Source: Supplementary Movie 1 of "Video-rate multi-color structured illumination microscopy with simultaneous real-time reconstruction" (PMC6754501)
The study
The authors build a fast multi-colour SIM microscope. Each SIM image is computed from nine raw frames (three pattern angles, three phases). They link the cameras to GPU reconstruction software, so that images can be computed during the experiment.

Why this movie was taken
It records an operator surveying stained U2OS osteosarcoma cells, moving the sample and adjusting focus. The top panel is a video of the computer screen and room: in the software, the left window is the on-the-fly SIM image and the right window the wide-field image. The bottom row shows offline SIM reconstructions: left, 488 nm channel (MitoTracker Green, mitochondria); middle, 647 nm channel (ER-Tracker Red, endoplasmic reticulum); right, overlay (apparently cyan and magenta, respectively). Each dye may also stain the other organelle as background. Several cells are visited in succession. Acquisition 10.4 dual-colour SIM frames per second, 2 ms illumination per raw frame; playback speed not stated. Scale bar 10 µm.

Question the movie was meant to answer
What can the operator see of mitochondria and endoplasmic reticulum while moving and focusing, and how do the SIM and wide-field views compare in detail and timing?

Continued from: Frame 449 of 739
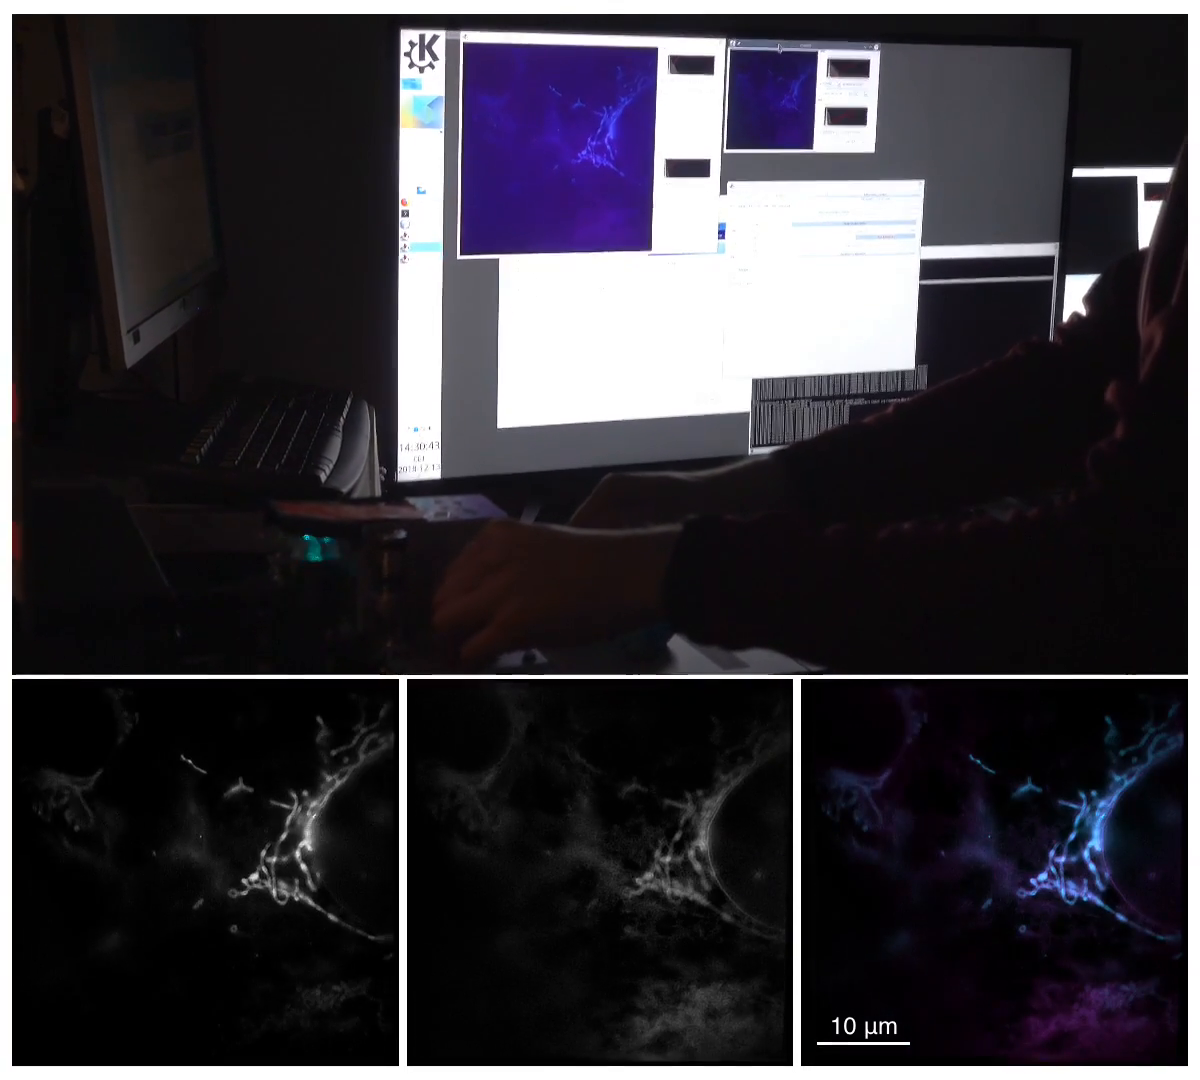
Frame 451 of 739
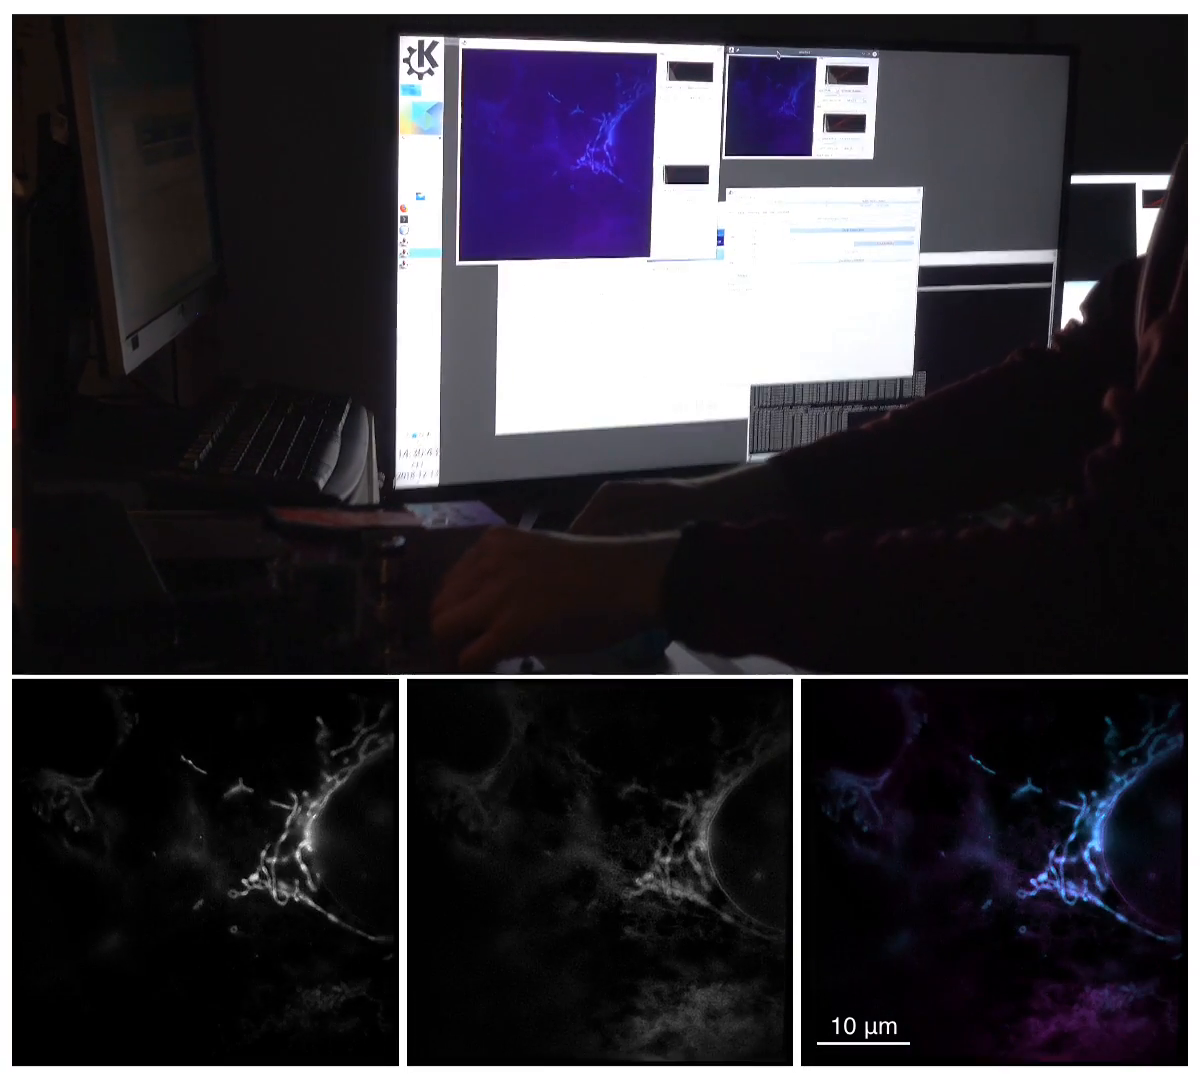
The cells did not visibly change over these two frames. The mitochondrial branches along the nuclear envelope, the detached short mitochondria, the small MitoTracker ring and the ER-Tracker rim all keep the same shape and place. The shift in the upper panel is only the room camera moving, since the cells stay put in the offline reconstructions.

This tells us that stage and focus are briefly at rest, and that organelle motion is too small to see over so short a time. Mitochondrial transport in other cells is typically well under 1 µm per second, so stillness here says nothing about whether these mitochondria are being actively moved. The ER lace beyond the cluster also holds its pattern, although it is too faint to judge whether individual tubules shift. Live SIM still separates the branches better than wide-field.

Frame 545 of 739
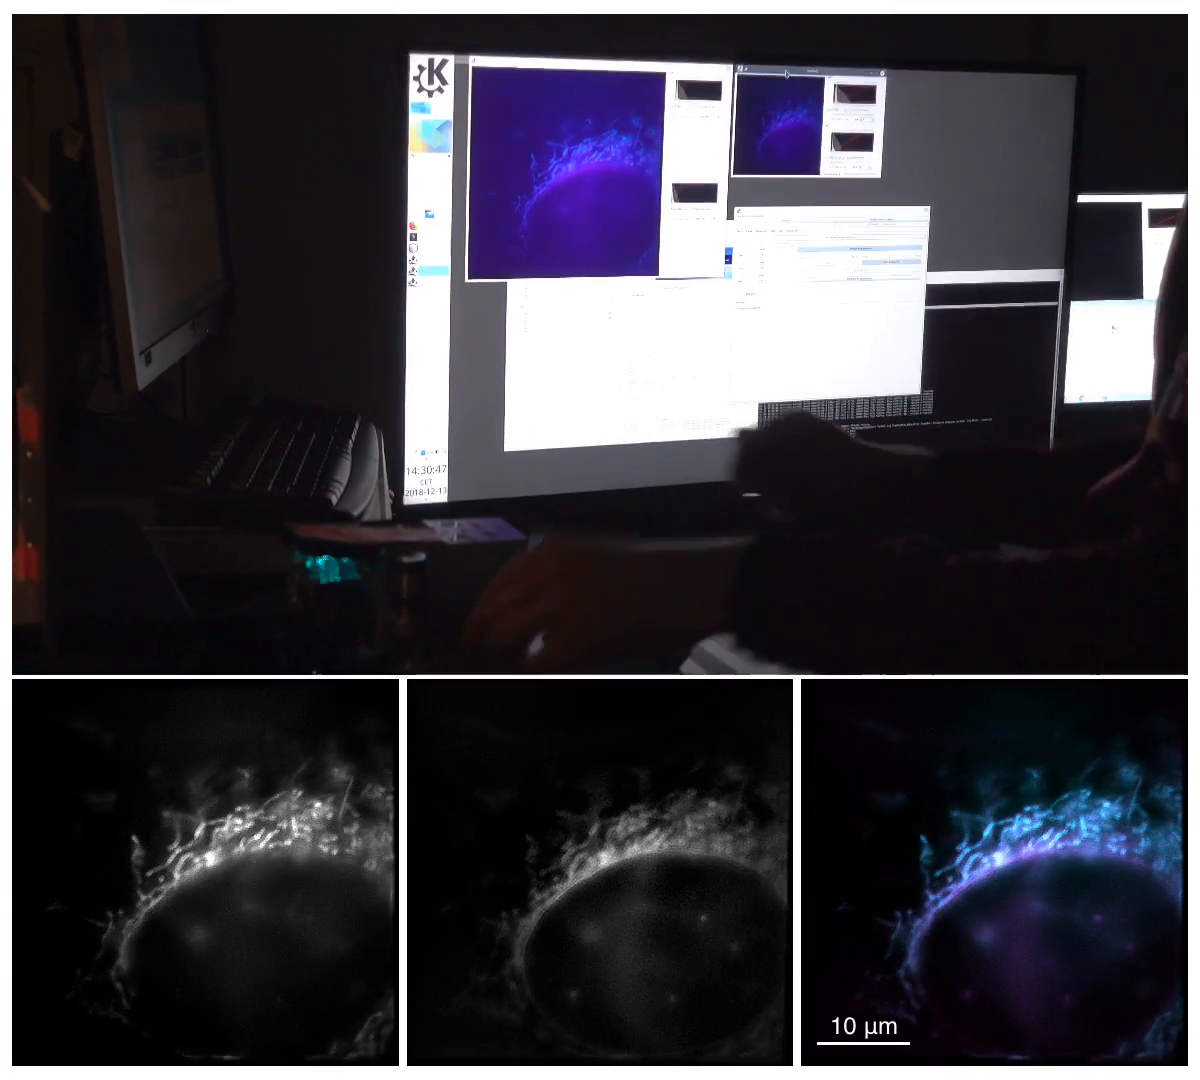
The survey stays with the two-armed network and slides around its nucleus until a crowded side of the same cell comes into view. Successive views overlap: the triangular cluster, a detached Y-shaped mitochondrion and a broad patch over the nucleus shift together, about 13 µm along the nucleus, 13 µm across it, then 6–7 µm further along. The moves take about three seconds by the on-screen clock, so no organelle crossed the cell.

On the way, ER-Tracker traced a nucleus about 22 µm across its short axis and nearly 30 µm long, with a nearly continuous mitochondrial thread lining its opposite edge for over 15 µm. Here mitochondria instead crowd into a cap of short, curved and branched strands over one side, thinning to isolated threads along the flank. Such crowding often forms where microtubules converge near the centrosome, but neither is labelled here. The strands were sharp, became streaked, then returned as a thicker, hazier cap with fainter flank threads. This suggests a change of focal height through stacked mitochondria, not remodelling.

ER-Tracker shows several compact intranuclear spots, possibly envelope infoldings. The broad patch appears with MitoTracker too, so it is more likely blur or shared staining. ER signal in the cap largely copies the mitochondria and may be cross-staining. Live SIM separates cap strands; wide-field shows mainly a glow.

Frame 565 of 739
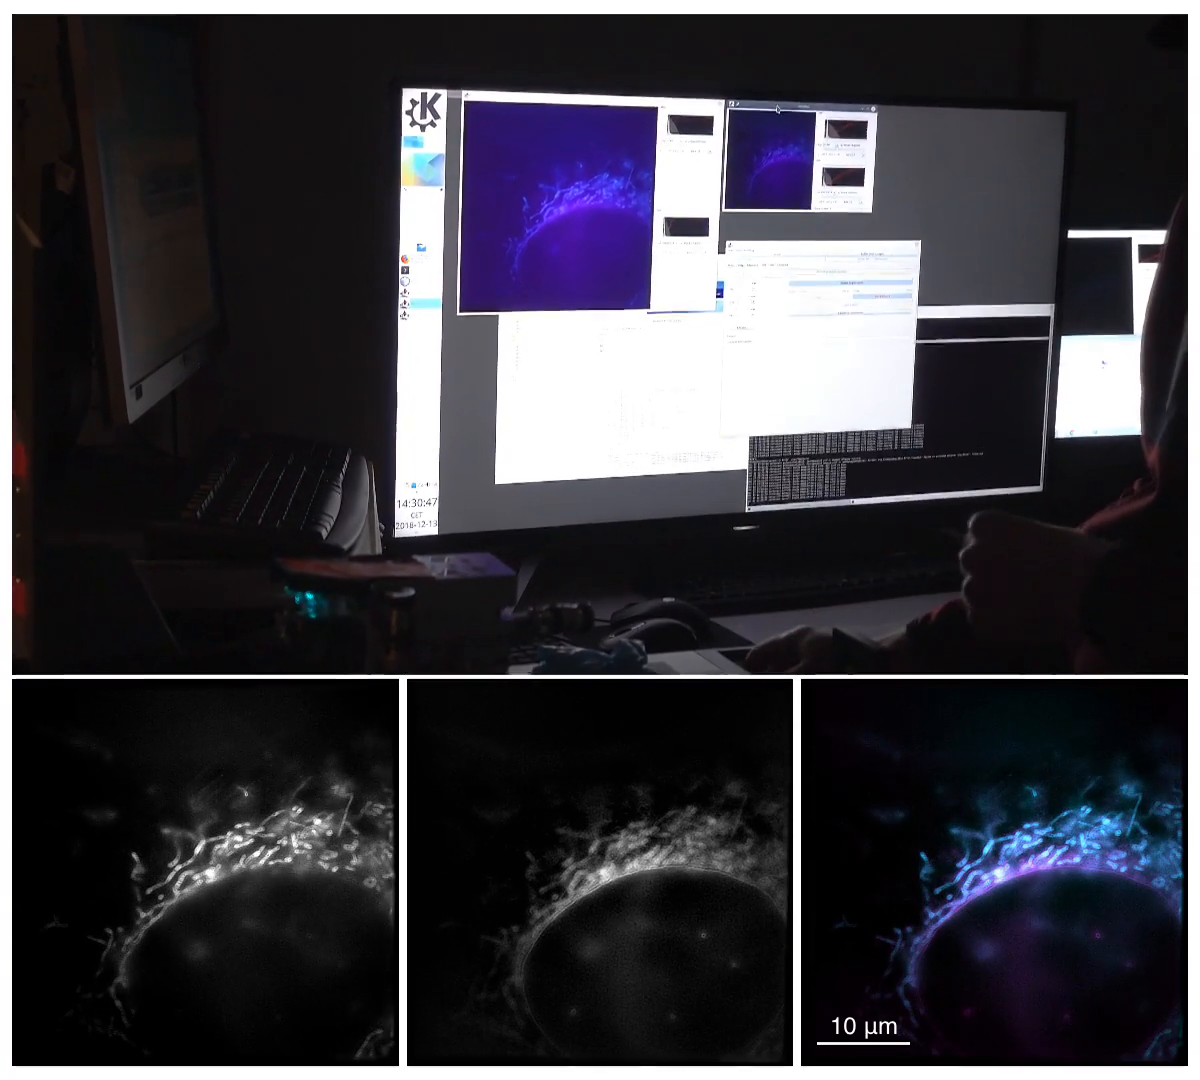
The cap's mitochondria turn out to be distinct rods and curved strands packed beside the nucleus, not the hazy mass seen just before. MitoTracker sharpens almost at once and the strands then hold their layout, all within the same second of the on-screen clock. Cap, envelope and intranuclear spots also shift together by nearly 2 µm, so a small stage movement with refocusing explains the change, not fusion, division or transport. Once at rest, the cap already dims by about a tenth in half a second with MitoTracker while ER-Tracker holds steady, probably bleaching.

ER-Tracker now traces the envelope as a thinner, crisper line under the mitochondria, confirming that nucleus and cap are close neighbours. Several pinpoint spots inside the nucleus are clear mainly with ER-Tracker, which fits small envelope infoldings. The broader patch shared with MitoTracker stays diffuse, so it is more likely blur from another height or nonspecific staining. ER signal in the cap still copies many mitochondria, so real contacts cannot be distinguished from cross-staining. Live SIM resolves more of the strands than wide-field, which now shows the brightest ones softly.

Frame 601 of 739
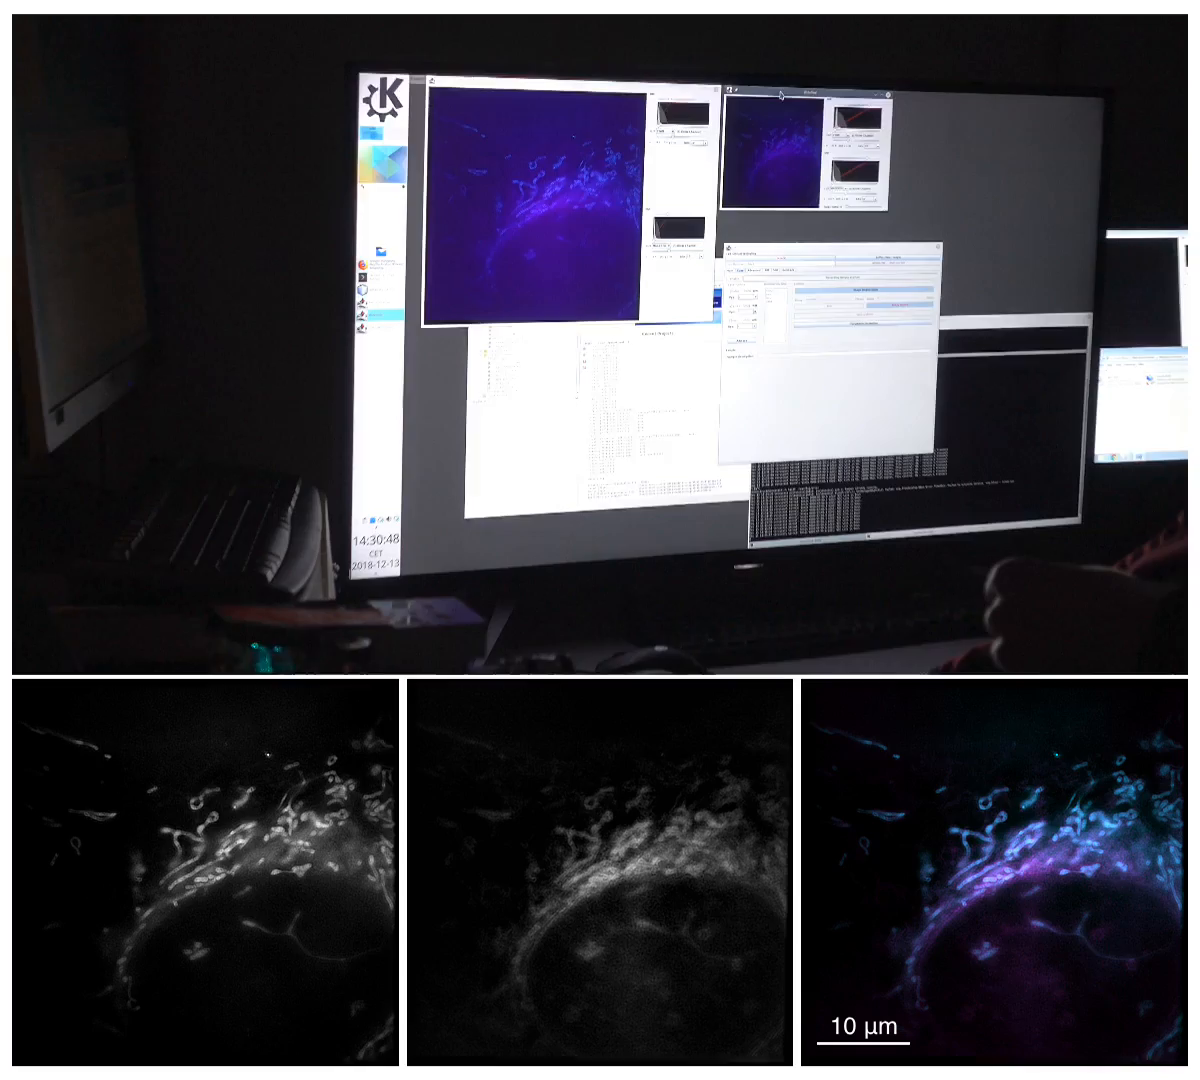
Mitochondria also lie across the face of this nucleus, in a layer out of focus until now. After holding still, the cell is cut at a new height within one second of the on-screen clock: ER-Tracker's crisp envelope rim softens into a broad band, its pinpoint spots fade and the nuclear interior turns grainy. Sharp rods, loops and threads appear in the outlying cytoplasm, so the focus probably moved toward the coverslip, beneath the nucleus.

Inside the nuclear outline, MitoTracker resolves a branched thread over 10 µm long and a small cluster of short rods. The cluster sits exactly where both dyes showed a diffuse patch before, so that patch was probably these mitochondria out of focus. They are unlikely to be inside the nucleus, but could occupy an envelope groove. ER-Tracker copies both, perhaps by cross-staining. The cap keeps its overall layout, arguing against fission, but loses about a quarter of its MitoTracker signal against a few percent of ER-Tracker; some of that is refocusing, but the loss began while the cell held still, so bleaching probably contributes. Live SIM shows the newly focused strands, wide-field mainly the cap.

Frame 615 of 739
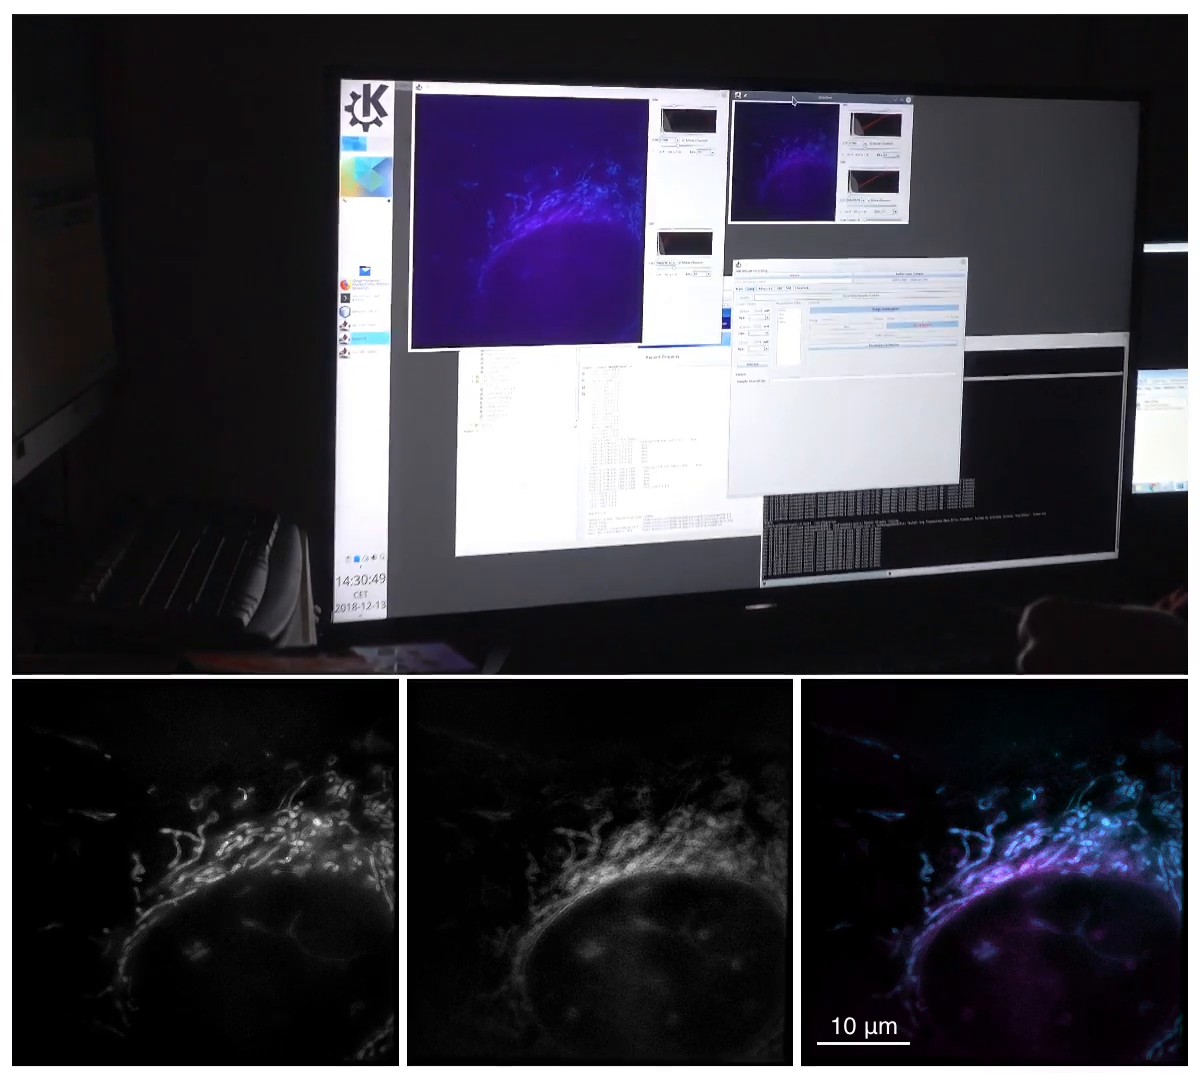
The focus is climbing back toward mid-nucleus, away from the mitochondria lying across the nuclear face. After a brief hold, and within about a second of the on-screen clock, MitoTracker shows the branched thread and the small rod cluster blurring together while the outlying threads fade. Their positions do not change, so neither transport nor fission explains this. Their shared fading supports the idea that both lie at a similar height, probably beneath the nucleus rather than inside it.

Meanwhile the cap fills in, and pieces along the nuclear flank now read as longer, more continuous strands. Some apparently short mitochondria were therefore probably longer ones slanting through the focal plane, so the "short rods" described earlier overstate how fragmented this cell is; fusion of so many at once would be implausible.

ER-Tracker tightens the envelope rim, and a few intranuclear patches with little MitoTracker persist, either infoldings or nucleolar staining. Live SIM follows the thread's fading; wide-field shows little beyond the cap.

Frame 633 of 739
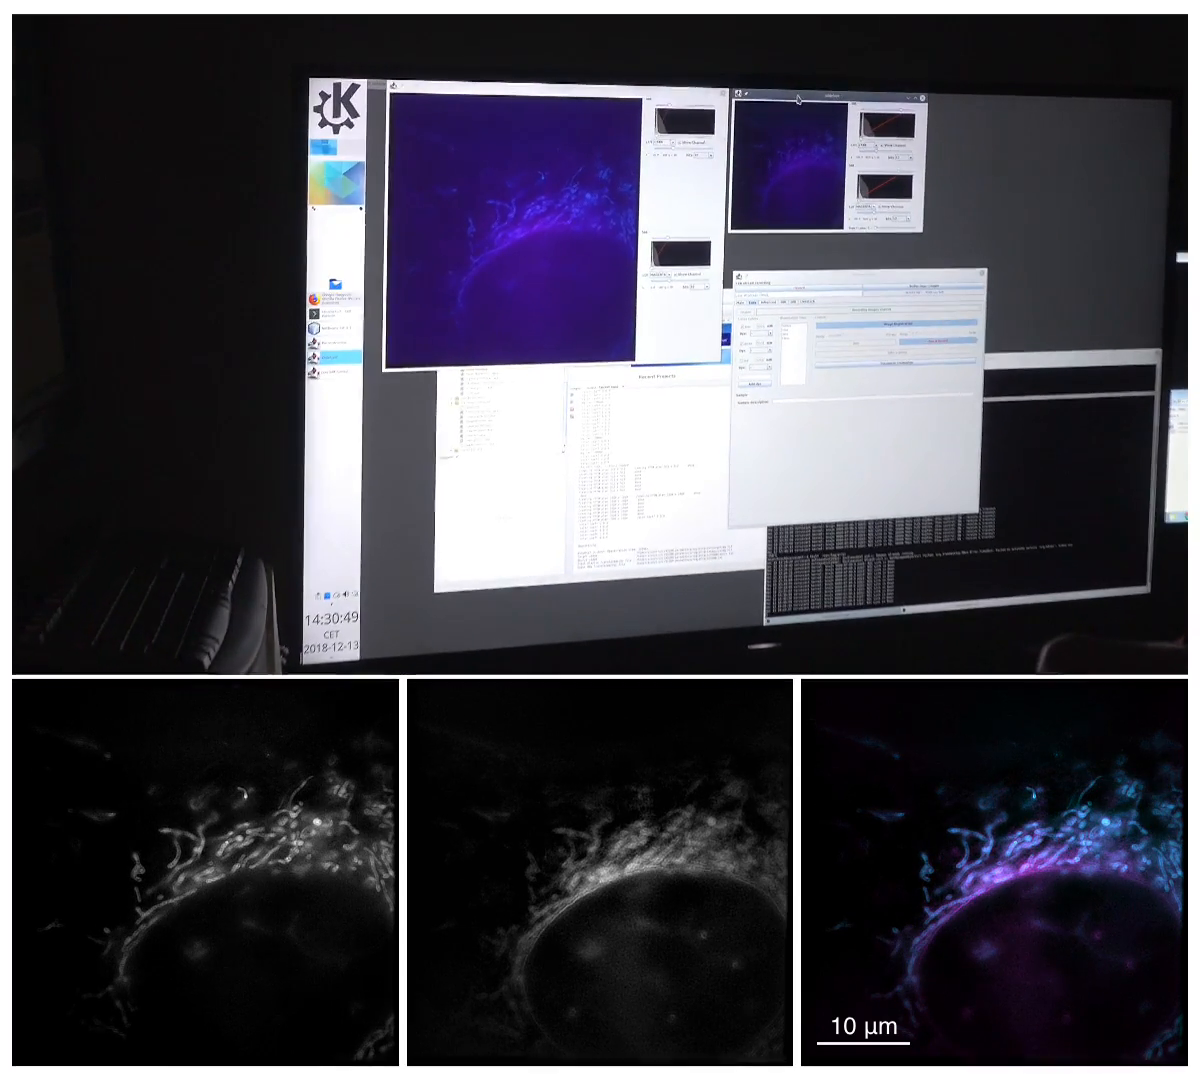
The focus makes the last of a short climb and then rests partway to mid-nucleus, nearly clear of the mitochondria that crossed the nuclear face. Within a fraction of a second MitoTracker shows the branched thread dropping in place to a faint trace and the rod cluster blurring, just as outlying threads fade and ER-Tracker's spots sharpen, so this drop is optical sectioning and not mitochondrial movement. Once the focus rests, spots and outlying threads hold nearly steady, yet the cap goes on losing MitoTracker signal while its ER-Tracker signal does not fall. That slower loss is best explained by bleaching. The cap strands keep their layout, many running along the envelope.

ER-Tracker tightens the envelope into a thin, smooth line around a darker interior, where several small spots become crisper as the thread disappears. These spots therefore lie at a different height from the thread, probably within the nucleus, which favours envelope infoldings, although nucleolar staining remains possible. The patch over the rod cluster stays clearer with ER-Tracker than MitoTracker; an envelope groove holding mitochondria at its mouth could explain this, but so could blur.

Live SIM follows the cap and rim, while wide-field gives a softer version.

